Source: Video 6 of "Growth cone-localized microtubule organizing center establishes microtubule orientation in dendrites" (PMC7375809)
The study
The authors film the PVD sensory neuron in living, immobilised young (about L2) C. elegans larvae while its first dendrite grows out, and ask how the orientation of dendritic microtubules is set up and which proteins, including motor proteins, take part.

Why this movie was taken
It is the wild-type reference for GIP-2 behaviour, to be compared with motor mutants. Green is GIP-2::GFP, tagged at its own gene; GIP-2 is a core component of the γ-tubulin ring complex, which nucleates microtubules. Magenta (label PVD) is a membrane mCherry marker outlining the neuron. The marker can also label other cells nearby, and gut granules can appear as unrelated green spots. Single panel, growth cone region of the dendrite; the paper's images usually have anterior to the left. The printed clock runs from 0.0 to 239.2 s, about 0.8 s per distinct frame (the methods give 200 ms for such recordings; the difference is unexplained). No scale bar is visible in the frames supplied.

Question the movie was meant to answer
Where is GIP-2 in the outgrowing dendrite, and do its position and arrangement change over about four minutes, and if so how?

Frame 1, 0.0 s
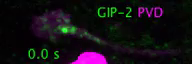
The PVD neuron is extending its first dendrite, and its leading growth cone must be supplied with microtubules that serve as tracks for motors carrying membrane and receptors. Each microtubule has a dynamic plus end and a minus end, and most mature C. elegans dendrites hold theirs largely minus-end-out, unlike axons. How a young dendrite reaches that arrangement depends partly on where microtubules are born. γ-Tubulin ring complexes template new microtubules and can cap their minus ends, so endogenously tagged GIP-2 marks potential nucleation sites, though its presence alone does not prove nucleation. The movie asks whether these sites stay put or travel with the growing tip.

At the start, GIP-2 is concentrated where the broad growth cone narrows into the dendrite: one intense focus with a weaker one just behind it, toward the shaft. Fainter puncta are scattered in the growth cone and along the first stretch of shaft, while the more proximal dendrite carries little signal. This distal enrichment suggests a local pool of nucleators, perhaps clustered on a shared structure such as vesicles, but one frame cannot show whether it is anchored or moving. The saturated body beside the dendrite is probably another cell expressing the membrane marker, and the weak GFP signal outside the neuron may be gut granules.

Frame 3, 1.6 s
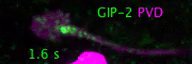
The main GIP-2 cluster holds its position at the growth cone neck over these 1.6 s, as does its weaker neighbour on the shaft side, so the two behave as one persistent assembly and not as freely diffusing complexes, which would disperse within this time. That fits γ-tubulin complexes bound to a shared structure or to the microtubule array, but such a short interval cannot separate true anchoring from slow transport or pauses between runs.

The smaller puncta seem less settled. In the first stretch of shaft, two faint puncta stay put, while an elongated patch of GIP-2 just proximal to them appears as a compact spot slightly closer to the growth cone. This could be a short tipward movement of a small GIP-2 carrier, though a focus change could produce it too: the membrane marker brightens along the whole neuron at the same time. The growth cone outline shows no clear advance.

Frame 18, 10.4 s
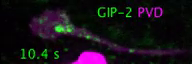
The GIP-2 cluster is not fixed in place: over about 9 s it creeps tipward, from the neck into the base of the growth cone, by nearly the width of its brightest focus. The weaker focus behind follows, and the two intermittently appear bridged before separating again. They behave like linked bodies, perhaps neighbouring vesicles carrying γ-tubulin complexes. The growth cone's leading edge barely advances, so the cluster gains ground on it instead of simply being carried along by outgrowth.

A punctum farther back in the dendrite stays put, which argues against whole-animal drift. Slow, gradual displacement fits a motor pulling against drag or tethers, or sliding of attached microtubules; the frames cannot tell these apart. Small puncta in the distal shaft shift and flicker without a clear common direction, leaving the earlier suggested tipward carrier unconfirmed. The stillness over the first 1.6 s therefore reflected slow movement or a pause, not permanent anchoring.

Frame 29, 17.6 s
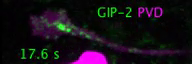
The GIP-2 cluster stops advancing and rearranges in place at the growth cone base. The leading focus first holds position while the trailing one brightens to nearly match it around 13 s. The leading focus then stretches into an oblong by 16.0 s and shortens again by 17.6 s, ending slightly nearer its almost stationary partner, a net shift of less than its own width. The pair now lies more obliquely, in line with the shaft. The earlier creep was therefore one phase of intermittent movement, not steady transport.

Stretching followed by compaction suggests several γ-tubulin-bearing bodies jostling within the cluster, or a deformable carrier pulled along microtubules by competing forces; rotation or focus changes could contribute. The growth cone reshapes its margin without clear advance, so this rearrangement is not simply coupled to outgrowth. The farther-back punctum remains in place but appears more diffuse, while shaft puncta mostly hold position until their pattern shifts at the end, with no clear directed run.

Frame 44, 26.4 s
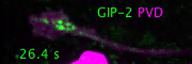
The GIP-2 cluster opens into a group of separate bodies while staying at the growth cone base. The leading focus first grows a lobe on its tipward side, then merges with its trailing partner into a compact mass at about 20 s. By 24.8 s this resolves into roughly four puncta, and by 26.4 s into about five, the added ones lying toward the shaft. The earlier "pair" was therefore probably several bodies below resolution. This supports γ-tubulin complexes spread over a cluster of vesicles, though better focus may help separate them.

The shaft just behind loses most of its puncta as the cluster broadens. One punctum seems to step tipward between 23.2 and 24.8 s, hinting at delivery into the pool, but alternate fading and brightening of two neighbours could look the same. Within the growth cone, a punctum sharpens ahead of the cluster by 22.4 s and then stays put; it is not seen leaving the cluster. The growth cone shows no clear net advance.

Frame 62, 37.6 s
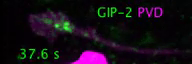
The GIP-2 cluster partly pulls apart, and most of it moves back toward the shaft. Until about 30 s the brightest focus stays put while its neighbours regroup. Between roughly 32 and 36 s it slips shaftward by somewhat less than one focus width, then stops and ends joined to a neighbour. A smaller body separates on its tipward side by 33.6 s and remains near there, leaving a dim gap.

The growth cone's leading edge holds its position, so this is movement inside the dendrite, not retraction of the tip. The cluster can therefore move both ways, and its parts can move independently. That fits several γ-tubulin-bearing carriers, loosely linked and probably pulled by opposing motors or attached to sliding microtubules. A rigid scaffold fits less well.

Meanwhile the shaft behind the growth cone bulges out on one side, locally nearly doubling its thickness by about 32 s. This is probably a small actin-driven protrusion; no strong GIP-2 focus sits in it.

Farther forward, faint GIP-2 puncta briefly line up toward the leading edge at 36 s, perhaps along a microtubule, then blur into a weak patch. Shaft puncta flicker without a traceable run.

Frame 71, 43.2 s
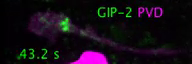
The GIP-2 cluster closes up again. The small body left on its tipward side rejoins the main group by moving back toward the shaft. Until 40.8 s it stays where it had separated, while faint GIP-2 signal intermittently bridges the gap. It then closes the distance within about 2.4 s, and by 43.2 s the cluster is one compact, lobed mass at the growth cone base. The shaftward bodies barely move, so the gap closes mainly because the straggler comes back.

A wait followed by a quick return suggests that a motor engages, or that a link between γ-tubulin-bearing carriers pulls tight; free drift would be less likely to bring it straight back to its partners. Some cohesion therefore seems to hold the cluster together despite its loose parts.

The growth cone's leading edge stays in place, so outgrowth does not explain the regrouping. Puncta along the shaft sharpen near 40.8 s and then fade, perhaps through focus, with no traceable run.

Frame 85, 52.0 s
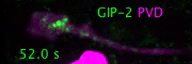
The GIP-2 cluster stretches tipward again, but only its front part moves. The brightest focus creeps into the growth cone by a little under its own width, in small steps, with a near-pause around 49–50 s and a further shift by 52.0 s. Two weaker bodies on the shaft side stay almost in place, so the compact mass becomes an elongated group with a distinct bright punctum at its front. Faint GIP-2 signal was already present there from 44 s, so that punctum may be a resident body coming into focus and not one newly pulled from the cluster.

This second forward phase, following the shaftward slip, supports back-and-forth movement of loosely linked carriers, probably under opposing motor forces or on sliding microtubules. The stationary rear bodies, and the lack of clear leading-edge advance, argue against drift or outgrowth carrying the whole group.

Farther forward, an isolated punctum roughly keeps its place. Shaft puncta reappear sharply at 52.0 s, as do those in the cluster, so focus is likelier than new arrivals.

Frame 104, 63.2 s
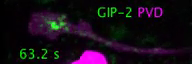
The GIP-2 cluster keeps extending tipward, again led by its brightest mass. From 52.0 to about 59 s this mass creeps deeper into the growth cone by somewhat less than its own width, then nearly stops. The bright punctum that had stood just ahead is no longer distinct by 53.6 s; the advancing mass may have merged with it, although fading would look similar. The mass then elongates, curves into a hook at 57.6 s, compacts, and ends two-lobed, as expected if several γ-tubulin-bearing bodies shift within it.

The rear bodies respond differently: one follows part of the way and becomes diffuse, while another at the neck barely moves. Uneven motor pulling on loosely linked carriers, or sliding of the microtubules they ride on, could explain this.

The leading edge does not advance, and several shaft puncta hold position, so neither outgrowth nor drift accounts for the displacement. Behind the neck, the side swelling of the shaft is now about twice the shaft's thickness and lies closer to the growth cone, so membrane is being remodelled well behind the front. The isolated forward punctum stays put until about 59 s, then fades. The brightest distal shaft puncta vanish early without a visible run into the cluster.

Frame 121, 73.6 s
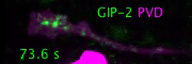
The GIP-2 cluster stops extending tipward and then splits into two strong foci. Its brightest mass compacts, stretches toward the shaft around 67 s, then rounds up slightly shaftward by 68.8 s before edging partway back, so it makes no lasting progress. Ahead of it, diffuse GIP-2 signal has been gathering since about 67–69 s. At 72.8 s the mass puts out a bright lobe on its tipward side, and at 73.6 s a bright, separate body stands about half a focus width farther on while the mass itself is smaller. A γ-tubulin-bearing carrier probably broke away and took a quick tipward step, as a motor engaging would produce; the weaker puncta already there may have added to its brightness.

A body at the growth cone neck stays in place. Farther back, a GIP-2 punctum becomes distinct at 67.2 s beside the swelling of the shaft and remains there, so some complexes may be locally tethered, or simply paused, while the distal group rearranges. The leading edge still shows no clear advance.

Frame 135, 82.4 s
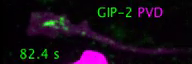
The two strong GIP-2 foci rejoin, and the group divides at a new place. Until about 77 s both foci hold position. Meanwhile the rear one stretches shaftward into an oblique chain, as though strung along a microtubule or pulled between opposing motors. From 77 to 81 s the front focus moves back by about half a focus width while the rear one edges forward by less. GIP-2 signal bridges them by 79.2 s, and by 82.4 s they form one elongated mass between their former positions. A weaker punctum remains for a few seconds where the front focus had been.

Two bodies closing on each other along one line suggests a link between γ-tubulin-bearing carriers drawing tight, or motors pulling them in opposite directions. The shaftward end of the chain stays behind as a separate body, and the one at the neck barely moves. Such repeated linking and parting fits several carriers, though focus could alter apparent bridges.

The punctum beside the shaft swelling persists, strengthening the case for local tethering. Another just behind it brightens at 77.6 s and fades without a traceable run. The leading edge does not advance.

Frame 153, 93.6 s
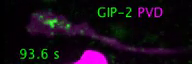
The GIP-2 cluster stops holding its forward position, regroups, and sheds a body toward the shaft. Until about 88 s the leading mass stays put, alternating between one elongated body and two touching lobes. Its brightest part then shifts shaftward by somewhat less than a focus width, and by 93.6 s it is a compact, branched mass with an arm pointing across the growth cone.

The upper rear body first edges tipward and lines up behind the main mass near 90 s. It then reverses: between 92.0 and 93.6 s it moves shaftward by most of a focus width, past the dimmer body at the neck. A reversal followed by a directed run away from the cluster is what a motor pulling a γ-tubulin-bearing carrier toward the shaft would produce, perhaps after a change in which motor dominates.

A small punctum clear from 89.6 s ahead of the mass stays there without following the shaftward shift. The one beside the shaft swelling also persists, supporting local tethering. Another appears behind it at 91.2 s, then disappears without a run. The leading edge makes no clear advance.

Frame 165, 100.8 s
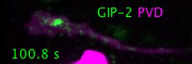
The GIP-2 cluster condenses and slides back toward the shaft while the growth cone's front begins to push forward. At 94.4 s its branched mass resolves into two lobes, with a chain of weaker bodies reaching toward the neck. By 96.0 s one bright mass dominates, and the front lobe has either joined it or dimmed. The mass moves shaftward by rather more than half a focus width, mostly by 96.8 s, then shifts only slightly while stretching and rounding up.

The body that was already running toward the shaft continues: it passes the neck by 95.2 s, slows, and fades near there by about 98 s. Its total run is nearly two focus widths in about six seconds. A second body stays at the neck. A retrograde motor pull on some γ-tubulin carriers, or backward sliding of their microtubules, probably explains both movements.

Meanwhile a pointed part of the leading edge starts to advance, from about 95 s. The punctum beside the shaft swelling stays put. The cluster and the front therefore move in opposite directions at the same time, so neither drift nor tip collapse accounts for the slide. The forward punctum becomes diffuse without following, so its tethering remains uncertain.

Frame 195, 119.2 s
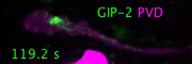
The GIP-2 cluster stops sliding shaftward and holds at the growth cone base for about 18 s, with only a slight drift tipward and toward one side of the growth cone, less than half its width. It still rearranges within that position. A small body stands out on its tipward side at 104.0 s, then seems to fuse with it into an oblique mass by 107.2 s. By 116.0 s the mass has an arm reaching shaftward, and it ends as several touching lobes. Shifting parts without net travel suggest γ-tubulin-bearing carriers caught between balanced opposing motor forces, or held on a paused microtubule array.

The growth cone itself moves forward: its leading edge gains most of half a focus width by about 108 s, then holds, and its ragged outline becomes rounded. This is probably actin-driven outgrowth, and the cluster does not follow it at once.

Faint GIP-2 puncta ahead of the cluster fade after about 110 s, leaving the front of the growth cone nearly empty; no run into the cluster is visible. The punctum beside the shaft swelling becomes indistinct after about 107 s, so its long-term tethering is now less certain. Some of this fading may be bleaching.

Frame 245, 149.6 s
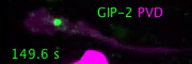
The GIP-2 cluster consolidates into a single round focus at the growth cone base, and a small GIP-2 body runs up the shaft toward it. At 124.0 s a small body stands apart on the cluster's tipward side, but by 129.6 s only faint signal remains there; it may have rejoined the main mass or dimmed. The remaining mass is oblong and oblique through 139.2 s, then shortens and rounds up by 149.6 s, with a net shaftward and inward shift of well under its own width.

A punctum in the shaft waits until about 136 s, then moves tipward by more than a focus width within about 3 s. It is lost for a frame near 140 s, and from 141 s a bright punctum sits about one focus width behind the cluster, most simply the same body having arrived. It does not enter the cluster. Such a wait followed by a directed run fits a motor delivering a γ-tubulin-bearing carrier to the distal pool.

Carriers within the cluster are probably being drawn tightly together, by links between them or by motors converging on one site; fusion, or bodies closer than the resolution limit, would look the same. The growth cone raises a lobe on one side, yet its leading edge does not advance, so compaction is not tied to visible outgrowth.

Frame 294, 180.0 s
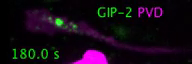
The GIP-2 cluster stays parked at the growth cone base for another 30 s, with a net shift of less than half its width, yet it remains internally active and gives off a small body. The round focus opens into two touching lobes by 159.2 s, becomes wedge-shaped, bulges toward the shaft at 172.0 s, and compacts again by 180.0 s. Its rounding up was therefore probably tight packing of several γ-tubulin-bearing bodies rather than lasting fusion, although one deformable carrier could change shape similarly. Balanced motor pulls, or attachment to a paused microtubule array, could hold it there.

At 172.8 s a small body stands on the shaftward side of that bulge, joined to it by a faint bridge. By 174.4 s it has moved on to the neck, nearly a focus width farther, where it stays. This looks like a carrier pulled out of the cluster by a motor running toward the shaft. Another punctum behind the cluster creeps shaftward by under a focus width between 150 and 157 s.

On the tipward side, a small body is sharp at 159.2 s, blurs, and is sharp again at nearly the same place at 180.0 s. The growth cone's side lobe flattens, and its leading edge does not advance.

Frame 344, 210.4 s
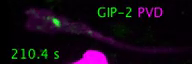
The GIP-2 cluster sends a thin arm into the growth cone, the arm's end comes away as a separate body, and both fade while the main body stays at the growth cone base. A small body stands just ahead at 190.4 s; by 195.2 s the main mass has elongated obliquely, and by 200.0 s a beaded chain reaches tipward as the main mass shrinks. From about 201 to 204 s it is a continuous curved strand. At 204.8 s its bright end stands apart across a gap, is bridged again at 205.6 s, is separate at 206.4–207.2 s, and is only faint puncta after 208 s. By 210.4 s the oblong main body sits tipward by less than half its width.

The strand could be a membrane tubule drawn from a deformable carrier by a motor and then pinched, as endosomes do in other cells, or γ-tubulin-bearing vesicles lined up along a microtubule. The end body fades in place and is not seen travelling on, so dispersal, recoil or defocus is possible.

At 184.0 s the neck punctum dims as another appears closer to the cluster, probably a tipward hop, then fades. Between about 192 and 198 s a faint punctum moves the other way, from just behind the cluster to the neck. Small bodies thus travel both ways along this stretch. The leading edge does not advance.

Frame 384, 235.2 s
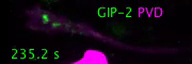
The GIP-2 cluster receives a body from the shaft and splits lengthwise, its front part moving deeper into the growth cone while its rear part stays behind. A punctum in the shaft sits nearly still until about 213 s, then accelerates tipward. It crosses the neck at 217.6 s, covering most of a focus width per 0.8 s, and merges with the rear of the cluster by 219.2 s, a run of more than three focus widths. This is direct evidence that GIP-2 from the shaft joins the distal pool, and its speed and straightness point to a motor.

The main body meanwhile opens into two touching lobes by 214.4 s, stretches obliquely by 218.4 s, and by 222.4 s forms two strong foci, still joined. The front focus then creeps further tipward and is separate by 230.4 s, having gained about one focus width overall. The rear one, which took up the newcomer, dims but remains near the cluster's starting position.

The front focus reaches the place where small puncta had persisted after the arm was lost, so resident γ-tubulin-bearing bodies may have joined it and exaggerated the travel, but the intermediate shapes favour real movement. The growth cone's leading edge does not advance, so this forward phase is independent of visible outgrowth.

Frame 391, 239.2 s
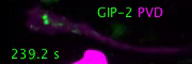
The front part of the GIP-2 cluster stops advancing and resolves into two bodies. Its shaftward lobe is weak at 235.2 s, separates slightly by 236.8 s and nearly matches its partner by 238.4 s, again suggesting several γ-tubulin-bearing carriers packed together. Meanwhile the rear body loses its bright focus and becomes a faint chain reaching shaftward. Material could have passed forward, but none is seen crossing the gap. Puncta also sharpen near the neck and at the growth cone's front margin as the whole image sharpens at 238.4 s, so refocusing may explain much of this.

Over four minutes, GIP-2 stays concentrated in the distal dendrite while its bodies creep both ways, separate and regroup, ending about two focus widths deeper than they began. The leading edge gains only about two thirds of a focus width, much of it at 95–108 s when the cluster was sliding back or parked. Small bodies also run between cluster and shaft in both directions. This fits a mobile pool of nucleators, probably vesicle-borne and motor-driven, held near the tip; the movie does not show nucleation itself, and motor mutants must test the mechanism.

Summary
Γ-Tubulin ring complexes template microtubules, so where a growing dendrite keeps them influences microtubule polarity. In this PVD dendrite, GIP-2 stays concentrated in a bright cluster between the growth cone neck and the growth cone itself, with weaker puncta elsewhere. The cluster creeps from the neck into the growth cone base (0–10 s) and resolves into several bodies (about 25 s). Most of it then slips shaftward (32–36 s), regroups by 43 s, and extends tipward again until about 59 s. A body breaks away in front at 73 s and rejoins by 82.4 s. The cluster retreats around 88–97 s while one body runs off toward the shaft and, from about 95 to 108 s, the growth cone's front advances. It then largely stays in place, packing into one round focus at 149.6 s. A thin arm forms and disappears (195–210 s). A body runs in from the shaft and joins the cluster at 219 s, and the front part moves deeper, ending as two foci at 239.2 s. Loosely linked, probably vesicle-borne complexes moved by opposing motors would explain this; sliding microtubules could contribute. In other PVD recordings, GIP-2 puncta overlap RAB-11 vesicles at the dendrite tip (PMC9714909), but here neither carriers, motors nor microtubules are labelled.

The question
The movie answers the question clearly for position and arrangement, but not for mechanism. GIP-2 is enriched in the distal dendrite throughout. Its cluster lies at the neck at 0.0 s and well inside the growth cone at 239.2 s, about two focus widths farther, after movement in both directions. Its arrangement changes repeatedly: separate bodies at 37.6 s, two main foci at 73.6 s, one at 149.6 s, and two again at 239.2 s. The leading edge also advances, by about two thirds of a focus width, partly at 95–108 s, so the cluster gains on it overall but does not move in step with it. In the paper's companion movies the GIP-2 cluster of an unc-116 (kinesin-1) mutant stays in the cell body, and that of a dhc-1 (dynein) mutant breaks into weaker, spread puncta; this fits forward movement needing kinesin-1 and cohesion needing dynein. Focus changes and a gradual loss of GFP signal, about half by the end, limit tracking of weak puncta. Nucleation is not shown.

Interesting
1. Small GIP-2 bodies travel between cluster and shaft in both directions: tipward at 136–139 s and 213–219 s, the second merging with the cluster, and shaftward at 92–98 s and 173–174 s. I am confident of the 213–219 s run and fairly sure of the others. The distal pool therefore exchanges material with the shaft. Imaging GIP-2 with RAB-11 at this speed, plus acute motor inactivation, would show which motor drives each direction.

2. The cluster's parts separate and regroup (33–43 s, 73–82 s), and the beaded arm becomes a continuous strand (201–204 s) whose end comes away before fading by 208 s. Linked carriers, a membrane tubule, or vesicles lined along a microtubule could each explain this. I am fairly sure of the rearrangements, unsure of their cause. Fast volumetric imaging with endosomal membrane and microtubule markers would distinguish these.

3. A side swelling forms on the shaft from about 24 s, grows to twice the shaft's thickness by 56 s and shifts toward the growth cone; a GIP-2 punctum persists beside it from about 67 to 107 s while the distal cluster rearranges. It may be locally tethered or a paused carrier. I am fairly sure it persists, but not that it is tethered. Imaging EBP-2 comets with GIP-2 would show whether microtubules grow from it; photobleaching would test whether its complexes exchange.

